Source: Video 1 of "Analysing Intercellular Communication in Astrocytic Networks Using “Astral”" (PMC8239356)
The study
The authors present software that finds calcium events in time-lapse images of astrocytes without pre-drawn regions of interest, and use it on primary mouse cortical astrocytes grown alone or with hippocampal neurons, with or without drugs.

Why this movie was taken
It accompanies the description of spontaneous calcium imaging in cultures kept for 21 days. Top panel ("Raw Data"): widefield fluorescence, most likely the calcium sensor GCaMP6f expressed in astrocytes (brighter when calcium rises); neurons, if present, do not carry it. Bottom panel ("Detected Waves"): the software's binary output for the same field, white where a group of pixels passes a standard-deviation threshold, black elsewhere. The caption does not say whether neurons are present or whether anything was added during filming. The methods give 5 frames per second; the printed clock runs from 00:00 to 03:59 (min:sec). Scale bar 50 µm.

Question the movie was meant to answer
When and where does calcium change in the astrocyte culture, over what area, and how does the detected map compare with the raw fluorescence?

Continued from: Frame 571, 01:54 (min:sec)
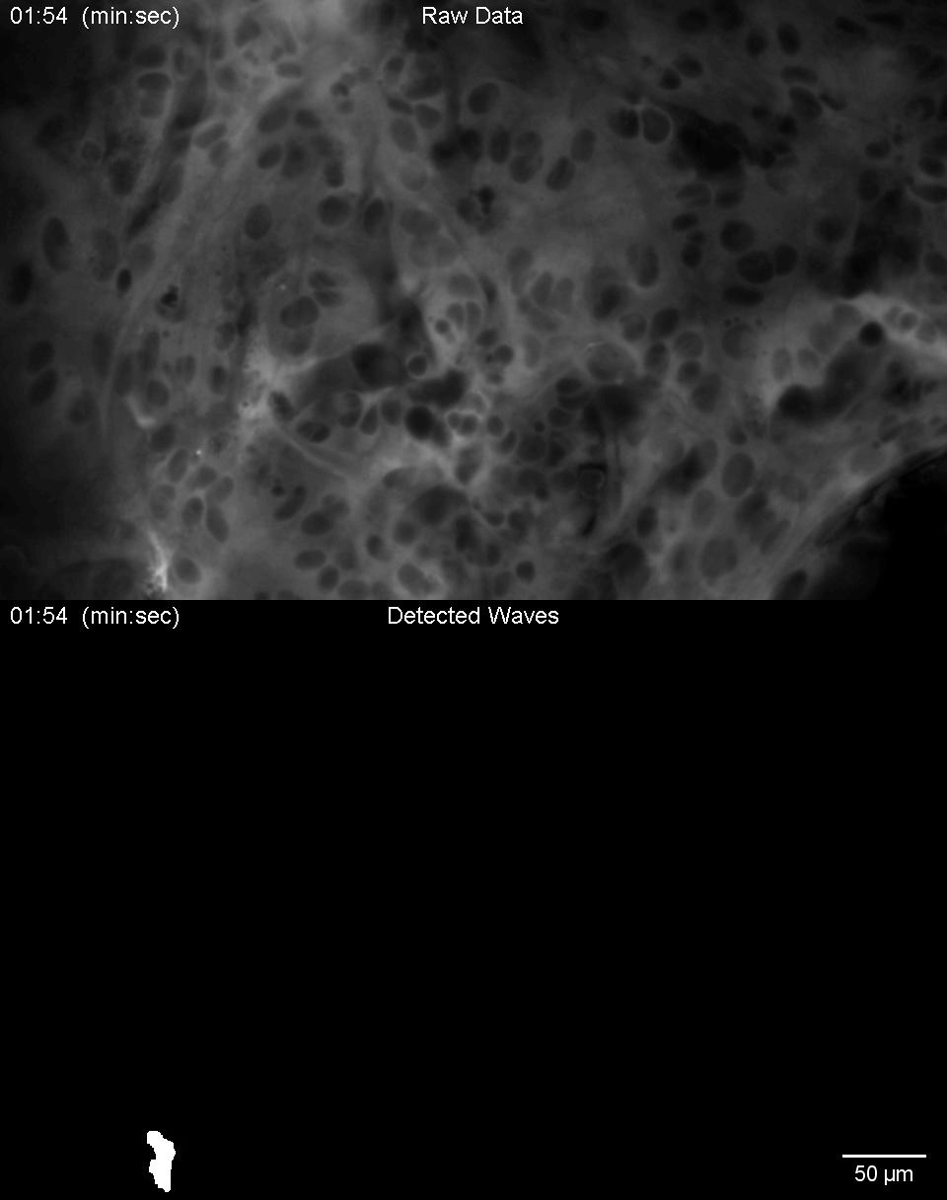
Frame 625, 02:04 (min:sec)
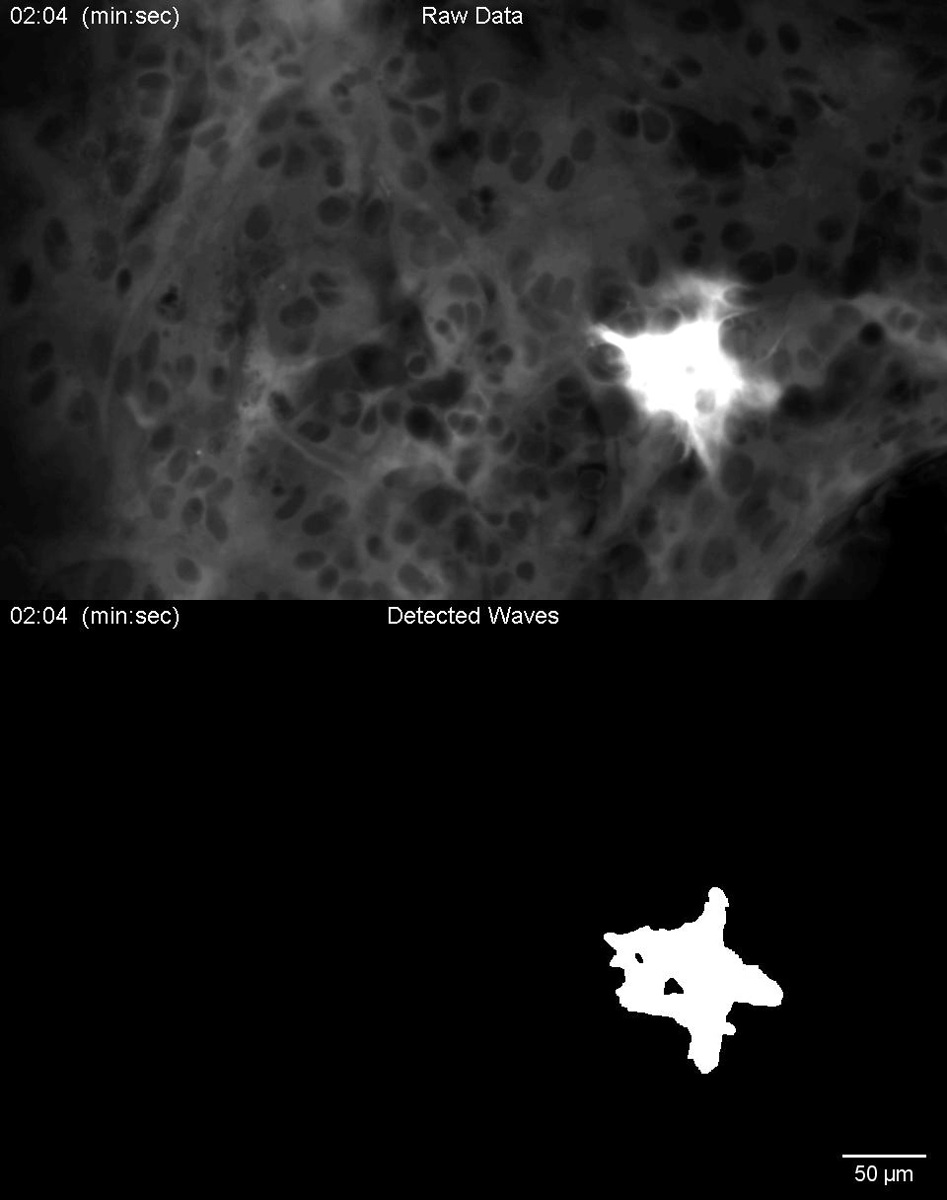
One stellate astrocyte to the right of the central cluster now mounts the largest calcium event so far, apparently a whole-cell response, in the same territory that flared unmarked at 40 s. At 123 s only a small branched core, about 35 µm across, glows. Roughly a second and a half later the soma is saturated and tapering processes are lit, with a detected area of about 105 by 110 µm. Filling from the core outward at some 25–45 µm/s suggests regenerative IP3-receptor release sweeping through continuous cytoplasm. A faint arc near one eventual tip at 119 s may hint at earlier process activity.

Dark nuclei stand out against the halo, but scattered light could illuminate neighbours, so recruitment is unproven. The detector misses the early core, then marks most of the cell; the hole in its map lies over saturated cytoplasm, not a clear nucleus.

The lower-left flare fades as a strip up to about 60 µm long, some 50 µm from it, brightens from about 118 s, so slow relay is possible. It is roughly 340 µm from the stellate cell, which probably fired independently.

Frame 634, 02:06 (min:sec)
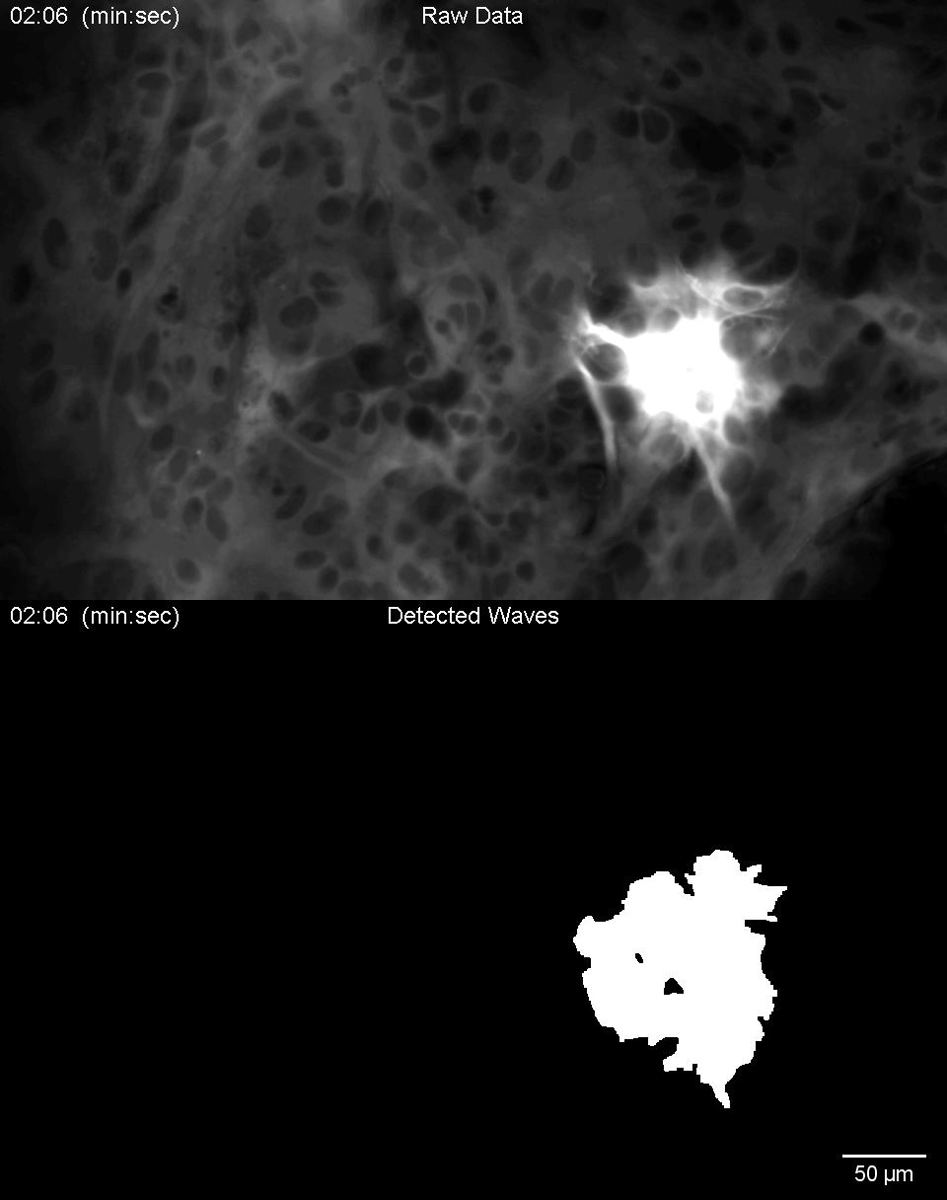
The stellate astrocyte's calcium rise is still travelling outward, so the previous note caught it before the response was complete. In under 2 s the lower process lights about 30 µm further toward its tip, roughly 15–20 µm/s. A slender strand about 65 µm long also brightens beside the left arm's tip, first near the arm and then further down. This order fits regenerative IP3-receptor release running along processes, with the soma as the source. The strand may be a curved branch of the same cell or a neighbour's process recruited through gap junctions.

Bright cytoplasm now outlines dark nuclei at the upper right, which strengthens the case for recruited neighbours, although fine branches wrapping those cells would look similar. The right arm is already slightly dimmer, perhaps early clearance, while the core stays saturated and hides its time course.

The detected area grows to about 125 by 150 µm, probably inflated by scattered light, yet misses the strand's lower half. The rest of the sheet stays quiet.

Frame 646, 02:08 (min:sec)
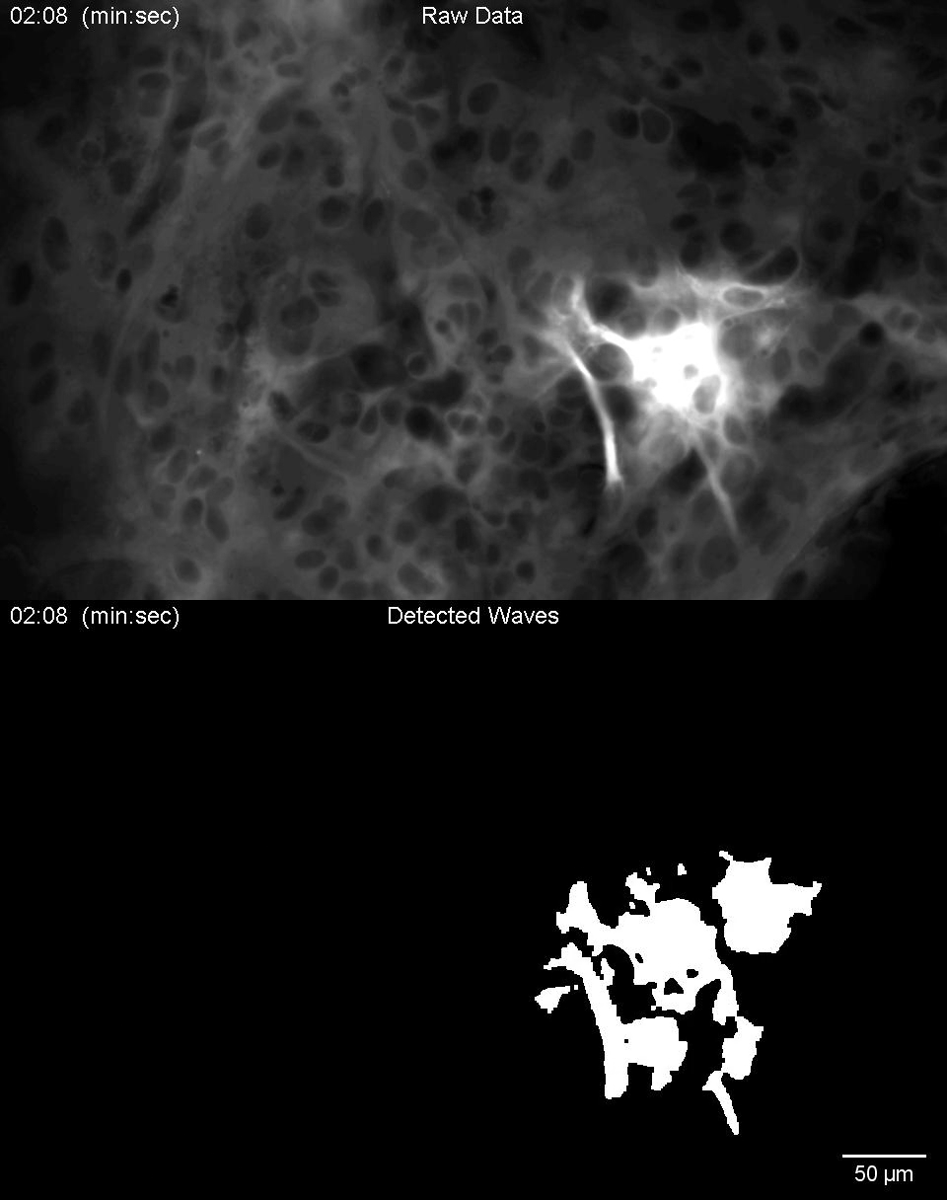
The stellate astrocyte's response is now splitting in time: its core is recovering while its periphery is still activating. Over about 2.4 s the saturated core shrinks by more than a third and dark, nucleus-like shapes emerge within it, consistent with pumps starting to clear calcium. The lower process and right side dim too.

Meanwhile, the slender strand brightens down to its lower end over about 2 s, giving an active length of about 80 µm. A branch about 20 µm long lights upward from the left arm's tip, and faint cytoplasm brightens further left. This delayed, outward order favours regenerative release fed by IP3 and calcium arriving from the arm. Gap-junction relay into a neighbour remains possible.

At the upper right, cytoplasm brightens around another nucleus as the core fades, so scattered light alone cannot explain that spread.

The detected area is largest at about 128 s, near 13,900 µm² and some 165 µm across, and then breaks into pieces within a second. It drops cytoplasm that is still bright around the core while keeping much dimmer areas, so it does not track absolute calcium.

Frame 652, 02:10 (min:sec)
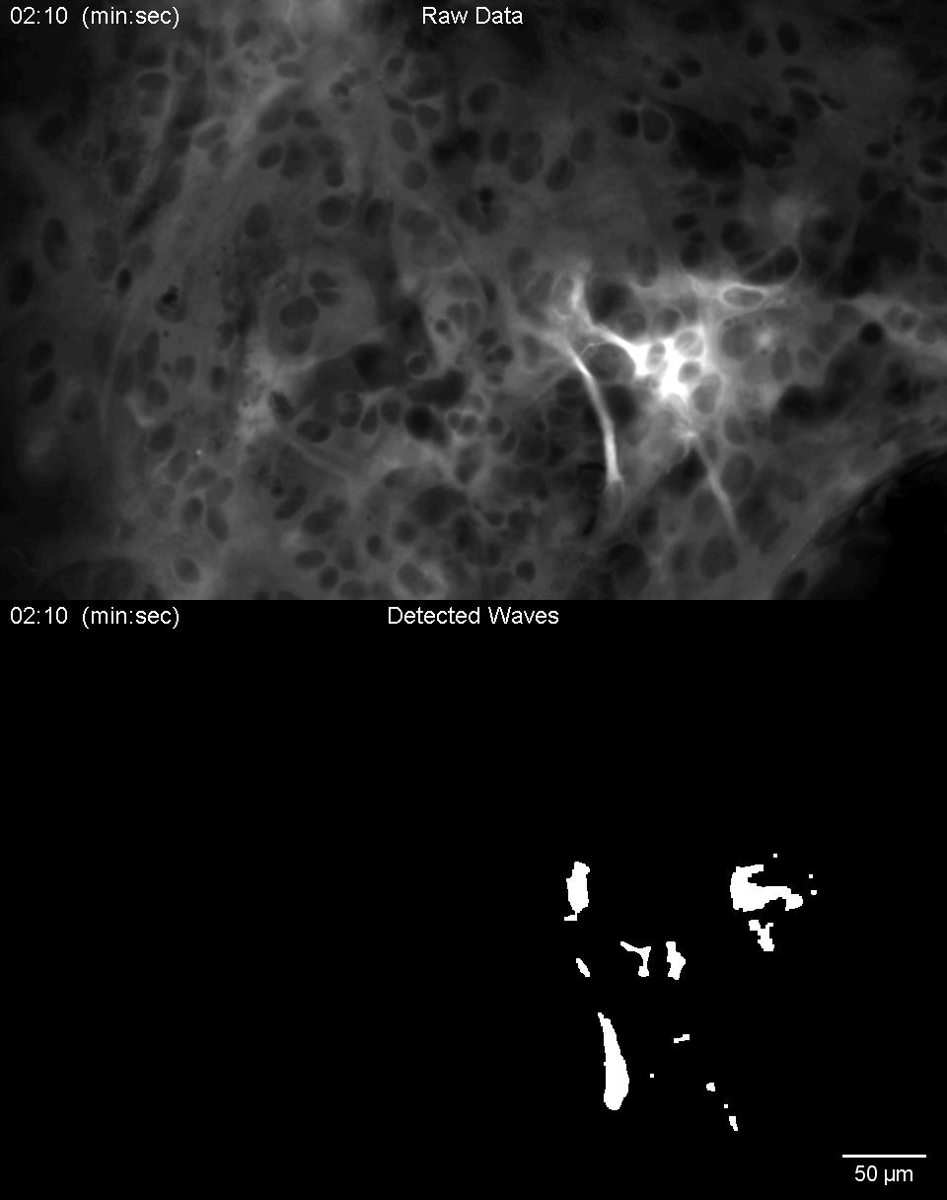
The calcium event has moved from spreading to recovery, and cells clear it in roughly the order they activated. Over about 1–2 s the saturated core dims steadily and its halo shrinks, consistent with SERCA and membrane pumps now outpacing release. The strand, a late responder, stays bright to its lower end but gains no visible length. Its detected part retreats toward that end, to about 55 µm, as expected if the part nearest the arm recovers first.

The fading core reveals several dark, nucleus-like ovals bordered by bright cytoplasm, so my "one stellate astrocyte" was too confident: this may be a tight group of coupled cells, or one astrocyte wrapped around unlabelled neighbours.

Cytoplasm beyond the upper-right nuclei brightens faintly while the core dims, which scattered light would not explain. It may be weak, late recruitment, though the detector barely marks it. Elsewhere the sheet remains quiet, so no wider relay is evident.

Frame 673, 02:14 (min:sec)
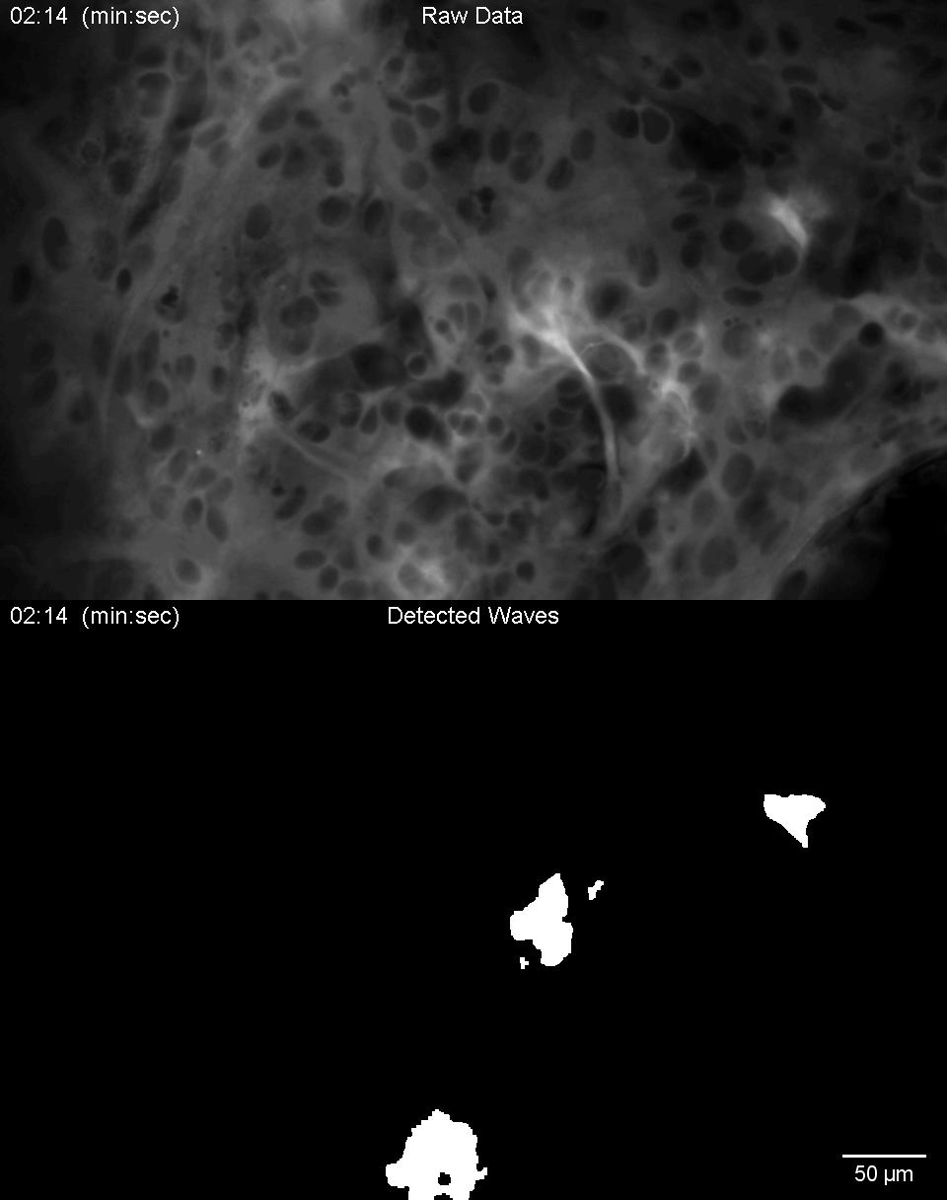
The astrocyte group's main event is ending, but calcium activity is still extending from its left side. The core loses about two thirds of its remaining rise over about 4 s, while cytoplasm beside the left arm's tip brightens and its detected edge advances some 30 µm, roughly 8 µm/s. This slower spread could reflect gap-junction or ATP relay, or release crossing thin cytoplasm of the same cell; in cultured astrocytes, ATP-carried waves travel at about 9 µm/s (PMC5640625).

At the upper right, the weakly glowing area beyond the nuclei flares within about a second into a patch some 35 µm across. Its earlier glow suggests priming by delayed input from the group, though local activation remains possible.

Cells at the lower edge activate from about 132 s, with detection growing inward to about 55 µm across. They lie over 150 µm from the left site, so an independent trigger or input from outside the field is plausible.

The strand now stays brighter near the arm than at its lower end, so my claim that recovery follows activation order was too general.

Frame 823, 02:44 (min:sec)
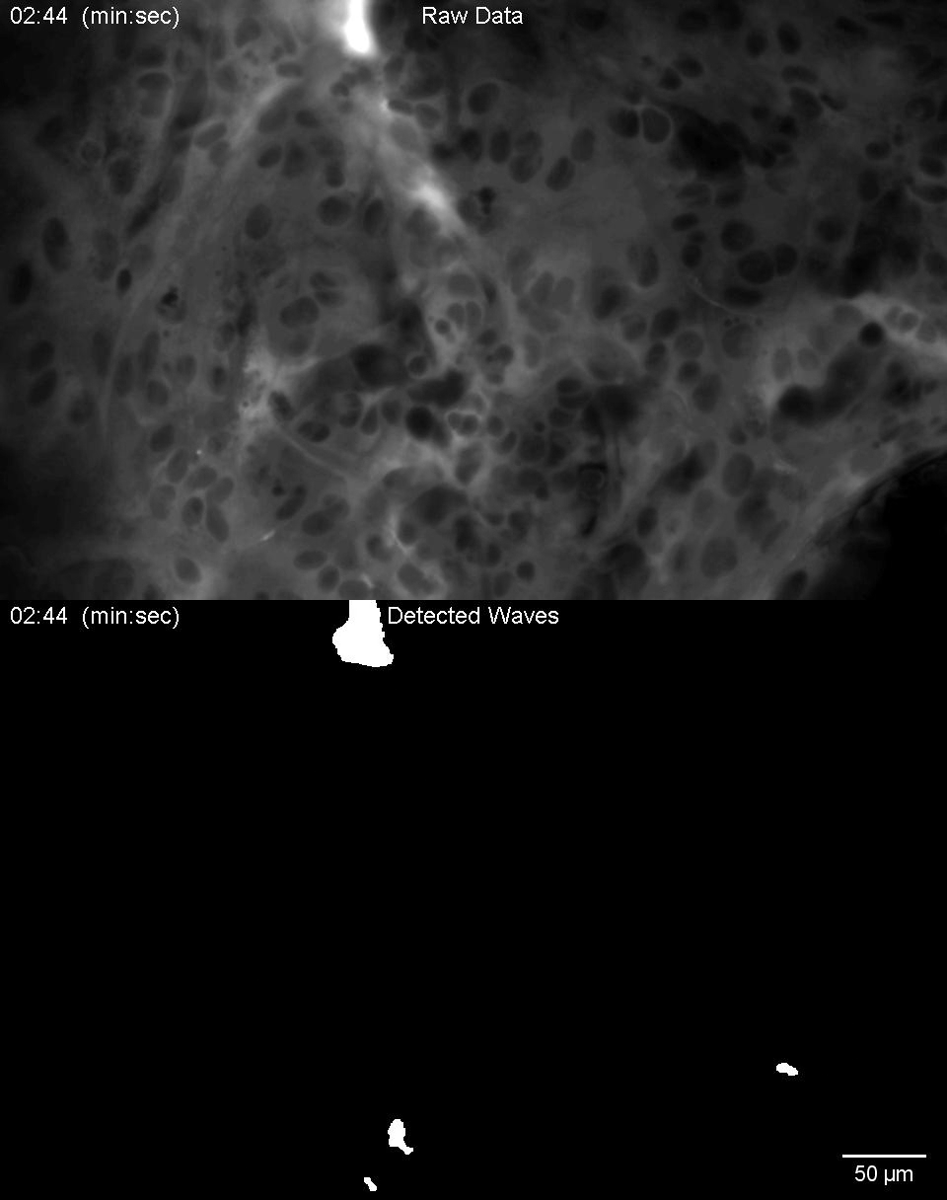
The group's activity ends with one last expansion: the upper-right patch widens to about 90 by 80 µm by 136 s, then fades, and its detection ends by about 141 s. A faint glow outlasts it along the strand, and no sustained network wave follows.

Cells along the lower edge then fire repeatedly. A flare about 65 by 55 µm starts at 139 s; a second, up to 90 µm wide and some 25 µm nearer the edge, rises at 148 s, and a weaker third at 156 s, before the second has cleared. Lingering IP3 retriggering release as stores and receptors recover would fit. A separate right-margin site is active at 145–150 s.

A band of cytoplasm left of centre, where brief spots appeared at 83 and 111 s, activates at 157 s and lights over about 75 µm within 3–4 s, spreading both ways from its middle. A faint spot at the upper edge appears at nearly the same time and flares intensely from 162 s. About 40 µm between them still stays dark, so released ATP, a shared trigger or input from outside the field fits at least as well as relay along the band. The detector marks the edge flare but never more than about 35 µm of the band.

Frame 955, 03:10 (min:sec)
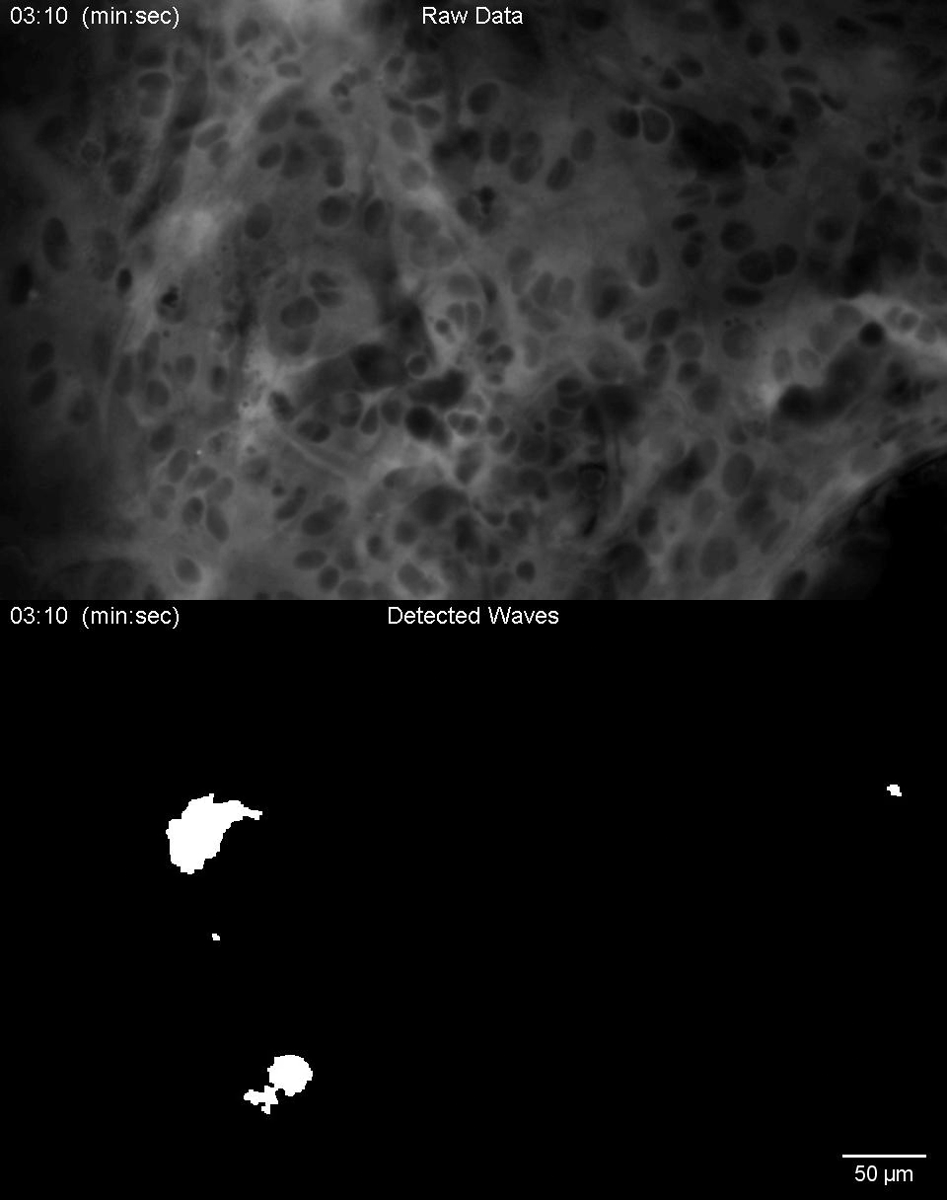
The band now pulses rather than firing once: its upper half peaks at about 161, 167, 172, 178 and 182 s, every 5–6 s, with the strongest rebound at 177–179 s also filling cytoplasm around adjacent nuclei. Its inner end stays raised between peaks and is still bright now. Cyclic IP3-receptor release and store refilling would give such a rhythm; repeated input from neighbours is an alternative. The detector marks only fragments.

In the lower middle of the sheet, a separate patch about 65–70 µm across flares at 171 s and is gone within about 4 s, the largest detected event of this interval. Near the left margin, a process flares by 173 s, then dims while detection shifts outward at roughly 7 µm/s, consistent with a short local wave.

At 187 s two places inward of that process activate almost together: a streak that grows to about 70 µm long, starting beside the arc-shaped cell, and a patch some 45 µm beyond its end. The gap between them lights at about 189 s, joining them briefly. Near-simultaneous starts favour a shared trigger over simple relay. Both are already dimming, with about 55 µm of the patch marked. A lower-left patch rises by about a third, near one detected at 177 s.

